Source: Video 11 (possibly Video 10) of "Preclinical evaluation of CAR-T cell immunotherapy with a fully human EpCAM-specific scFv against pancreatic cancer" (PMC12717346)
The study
The authors build second-generation CARs from a fully human anti-EpCAM scFv with a CD28 (28 CAR) or 4-1BB (BB CAR) costimulatory domain, put them in human primary T cells, and test them on pancreatic cancer cell lines, spheroids, patient-derived organoids and mouse xenografts.

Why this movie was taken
It belongs to the spheroid co-culture tests. The spheroid is most likely the mixed type: EpCAM-positive BxPC-3 cells expressing GFP (green) and EpCAM-negative hTERT-HPNE cells expressing RFP, mixed 5:1. Only GFP over bright field appears here, so RFP cells would have no colour. T cells, unlabelled, were added at an effector-to-target ratio of 4:1. File order and labels do not settle which CAR (BB CAR or 28 CAR) is used, or fully exclude a BxPC-3-only spheroid. Single panel, Incucyte live imaging, one image every 4 h for 3 days, clock printed. Scale bar 600 µm.

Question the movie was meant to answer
What happens over three days to the GFP-positive tumour cells, and to the spheroid as a whole, with these T cells present?

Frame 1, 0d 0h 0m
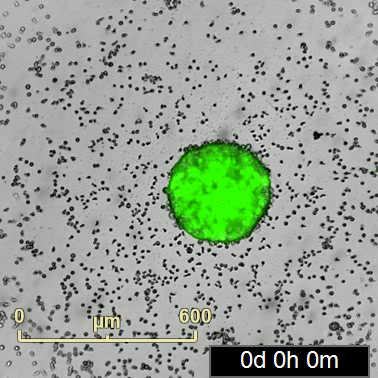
The tumour here is a compact ball of BxPC-3 pancreatic cancer cells, held together by cell–cell adhesion and about 350 µm across, surrounded by loose human T cells engineered to recognise EpCAM. When a CAR binds EpCAM on a tumour cell, its CD3ζ and costimulatory domains should trigger the T cell to release perforin and granzymes, secrete cytokines such as IFN-γ, and divide. To kill more than the outer layer, the T cells must find the spheroid, hold on and work inward through tightly joined cells. Cytosolic GFP reports living BxPC-3 cells, since a cell that loses membrane integrity leaks it. The ball is probably BxPC-3 alone: it matches the paper's other GFP-only spheroids in size, whereas a spheroid shown to contain RFP-positive HPNE cells starts at 410–440 µm.

At the start the tumour is intact: GFP fills the spheroid almost to a smooth, sharply bounded margin. Its dimmer patches are probably weak expressers or differences in depth, as spheroids in control wells have them too. Most T cells are still scattered singly or in small groups across the well, some slightly elongated as if already polarised. Small round cells stud the spheroid's rim, probably the first T cells to make contact, although loose surface tumour cells would look similar. No killing is evident yet.

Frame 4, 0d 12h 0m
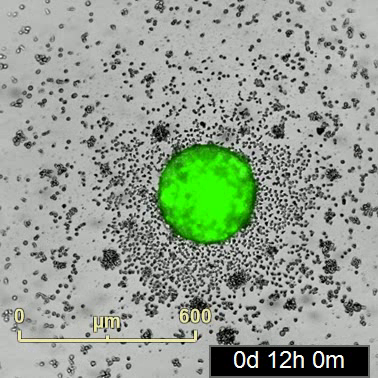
The T cells have massed around the tumour, but it is still intact. A dense carpet of them surrounds the spheroid by 4 h, too soon for division to explain. Settling and rolling toward the low point of a curved well is probably most of it: the carpet is lopsided, and a similar one forms in companion wells, evidently control T cells, where the tumour keeps its GFP. The crowd therefore doesn't show CAR-driven homing.

From 4 to 12 h the carpet thins by about a third away from the spheroid's edge. Compact clumps are already present at 4 h and persist, a few looking tighter by 12 h. They are far more extensive than in the control well with similar T-cell numbers. Activated T cells elsewhere stick together through LFA-1 and ICAM-1 [PMC6143661], so the clumps may mark activation. But many lie away from the tumour, and 4-1BB CARs can cluster T cells through ICAM-1 without CAR signalling through CD3ζ [PMC11291893], so clumping alone doesn't report target recognition.

The spheroid stays round, about 350 µm across and brightly GFP-positive, its total signal within about 3% of the start. Contact is in place, but no killing is visible yet.

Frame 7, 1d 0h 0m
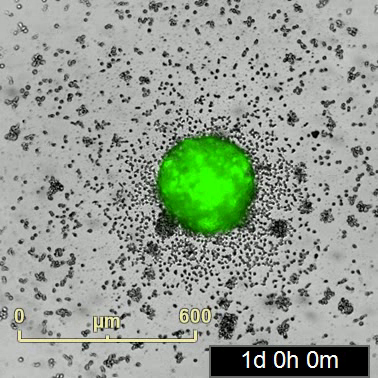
The tumour is beginning to lose GFP while keeping its form, the first sign that could be killing. Brightness holds to about 16 h; by 20 h dim patches open in the outer zone, and by 24 h they have joined into broad, dull areas along the flank facing the densest T cells, leaving a smaller bright core. That flank has lost about a third of its signal since 12 h, while the opposite side has barely changed. The spheroid stays round and about 350 µm across. BxPC-3 cells hit by perforin and granzymes would probably leak GFP while neighbours still hold their remains in place. In companion wells with control T cells the carpet-facing flank does not dim, so crowding alone is a poor explanation. T cells attached more tightly here could still shade it, and the core is too saturated to show small losses.

The T-cell carpet has thinned further, and a large clump now presses against the dimming flank. That suits engagement at the surface, but nothing here shows T cells inside, and clumps remain far from the tumour.

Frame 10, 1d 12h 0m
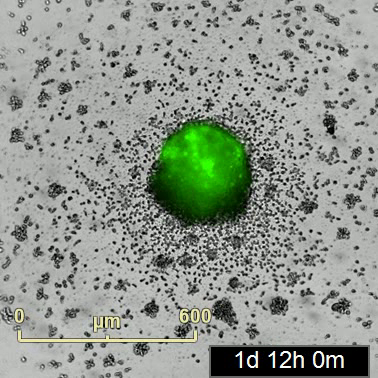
The tumour is now losing GFP progressively from one side, making killing of BxPC-3 cells the likeliest reading. Dimming deepens along the flank facing the densest T cells at 28 h, becomes a continuous dull zone by 32 h, and leaves that margin almost dark by 36 h, when total GFP is below two-thirds of the start. The saturated core shrinks to a small patch. Bright landmarks opposite the dark flank largely keep their arrangement, which weakens rotation as the explanation.

The spheroid is about 360 µm across but has become less regular, with a dark shoulder. Dead cells and attached T cells could fill this space without GFP. The blurred cell texture also suits T cells covering or scattering light from living tumour, so depth of killing is uncertain.

The large clump against the flank is no longer separate; it may have joined the spheroid or dispersed. The surrounding carpet has stopped thinning, and T-cell clumps cover more area again, through merging, further settling or possibly CAR-driven division.

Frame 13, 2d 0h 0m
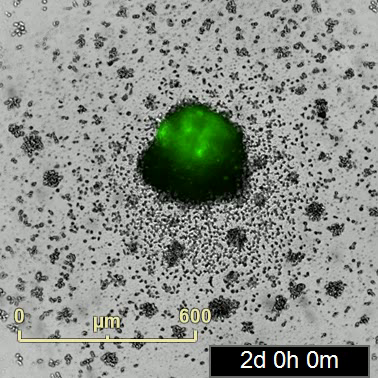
Killing has probably spread from the exposed flank through much of the tumour. GFP falls steadily at each 4 h step, to about a third of its starting total; by 48 h roughly the half facing the densest T cells is nearly dark, and the dimming has wrapped around one side. The remaining GFP-positive cap is fainter too, its saturated core reduced to a spot. That cap now has a thicker fringe of cells, probably T cells, so shading may contribute. Isolated GFP specks in the dark half could be surviving BxPC-3 cells or fragments still holding GFP.

The spheroid hasn't shrunk: it is about 360–380 µm across, but lopsided, with a notch between the GFP-positive cap and the dark shoulder. Dead cells still stuck together and attached T cells probably maintain this bulk.

The whole spheroid has slid about 60 µm away from the dense carpet, its bright landmarks moving with it, and T cells occupy the vacated floor. Clumps there have become fewer and more compact, while clumps across the field cover more area, consistent with activation or merging, but not proof of division.

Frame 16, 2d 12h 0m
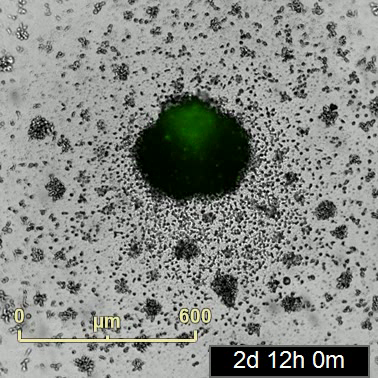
Loss of living BxPC-3 cells has probably reached the last refuge, the cap farthest from the densest T cells. Its brightest spots fade by 52 h, the GFP-positive patch at its side is mostly gone by 56 h, and by 60 h only a narrow, diffuse glow remains. The dark zone advances around both flanks, which suits T cells killing their way in from several sides. Some of the blurring may come from overlying T cells or debris, so the glow could hide deeper survivors. A few faint specks persist in the dark half, too weak to tell surviving cells from GFP-holding fragments.

The mass still hasn't collapsed; it has widened to about 400 µm along its longer axis, with dark lobes on either side of the cap. Attached T cells and adherent dead cells probably make up this bulk. One clump touches the dark flank at 56 h and is no longer separate at 60 h, consistent with joining. Companion wells with control T cells keep their GFP through 60 h, which makes CAR-dependent killing the best explanation, although the recording has no direct death marker.

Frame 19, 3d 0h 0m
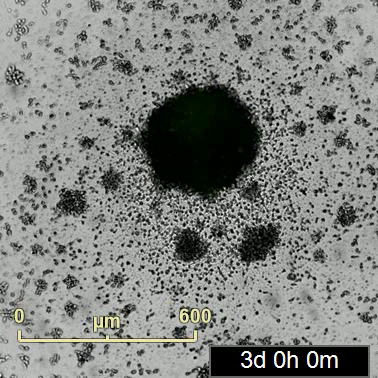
The tumour has now lost almost all detectable GFP, about 95% of its starting signal, so few living BxPC-3 cells probably remain. The last cap still glows at 64 h, with one brighter focus, then dims sharply by 68 h and is only a trace by 72 h. This makes a large pool of deep survivors less likely, although a thick, opaque covering of cells and debris could hide a few.

The mass itself persists, about 400 µm across, and its outline has filled in as its lobes and notch disappear. Attached T cells and sticky remains probably hold it together; living unlabelled cells can't be excluded.

Nearby T-cell clumps grow larger; an elongated one at 72 h, about twice the area of any at 68 h, probably formed by merging of neighbours. T cells therefore remain abundant and cohesive as target GFP disappears. In the companion control well with similar T-cell numbers, clumps stay small, so this fits activation by tumour contact. But 4-1BB CARs can also drive clumping through ICAM-1 without antigen [PMC11291893], and division is unproven.

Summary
CAR-T cells must reach an EpCAM-positive tumour, bind it and deliver perforin and granzymes, working inward through tightly joined cells. Here the spheroid, probably BxPC-3 alone, starts intact and brightly GFP-positive, about 350 µm across, with T cells scattered around it. By 4 h a dense T-cell carpet surrounds it, probably by settling in a curved well, since control wells show it too, and T cells have formed clumps. GFP holds until about 16 h. From 20–24 h it dims along the flank facing the densest T cells, which is almost dark by 36 h. About half the spheroid is nearly dark by 48 h, a faint cap remains at 60 h, and only a trace, about 5% of the starting signal, by 72 h. The likeliest reading is progressive killing of BxPC-3 cells from the exposed side. The mass does not collapse: it turns lopsided, then fills out again, ending about 400 µm across, probably held together by attached T cells and adherent remains. T cells stay abundant, in growing clumps.

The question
Largely answered. The GFP-positive tumour cells almost entirely lose their signal over three days: it is intact at 0 h, patchily reduced at 24 h, almost gone from one flank at 36 h, confined to a cap at 60 h and nearly gone at 72 h. The spheroid as a whole persists as an opaque, slightly larger mass. In two companion wells, evidently control T cells, GFP instead ends about 10–14% above its start despite similar or denser T-cell carpets, so dimming is neither bleaching nor crowding alone and killing probably depends on the CAR. Without a death marker, covering by T cells and debris could still hide survivors. The order and content of the companion movies suggest this is the BB CAR at an E:T of 2:1 on a BxPC-3-only spheroid, rather than the mixed type at 4:1; the movie itself doesn't print this. If so, it says nothing about sparing of HPNE cells. A separate mixed spheroid does: there GFP disappears while RFP spreads through the mass.

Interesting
1. GFP loss lags T-cell crowding by about 16 h and then advances from the crowded side. A companion well that also loses GFP dims first on its crowded side, whereas crowded flanks in control wells stay bright at that time. Local CAR-T number may limit killing, although slow GFP clearance could contribute. Confidence is moderate. Labelled T cells, a caspase or membrane-integrity dye and varied effector-to-target ratios would test it.

2. The spheroid moves about 180 µm over three days, mostly after 16 h and away from the dense carpet, while the surrounding floor shifts only about 10–15 µm, so this is not stage drift. A companion well that loses GFP moves the same way; the two control spheroids move toward the carpet. Crowding alone therefore explains it poorly; weakened adhesion or pushing by activated T cells might. The movement is clear, the cause a guess. Non-killing CAR-T cells and flat wells would separate these.

3. The mass widens from about 350 µm at 24 h to about 400 µm as GFP vanishes. Control spheroids widen similarly while keeping their GFP, probably by tumour growth, so the same size can hide opposite outcomes. Here T cells may be replacing or coating dead tumour. The persistence is certain, its composition unknown. Sections stained for CD3, EpCAM and cleaved caspase-3 would resolve it.

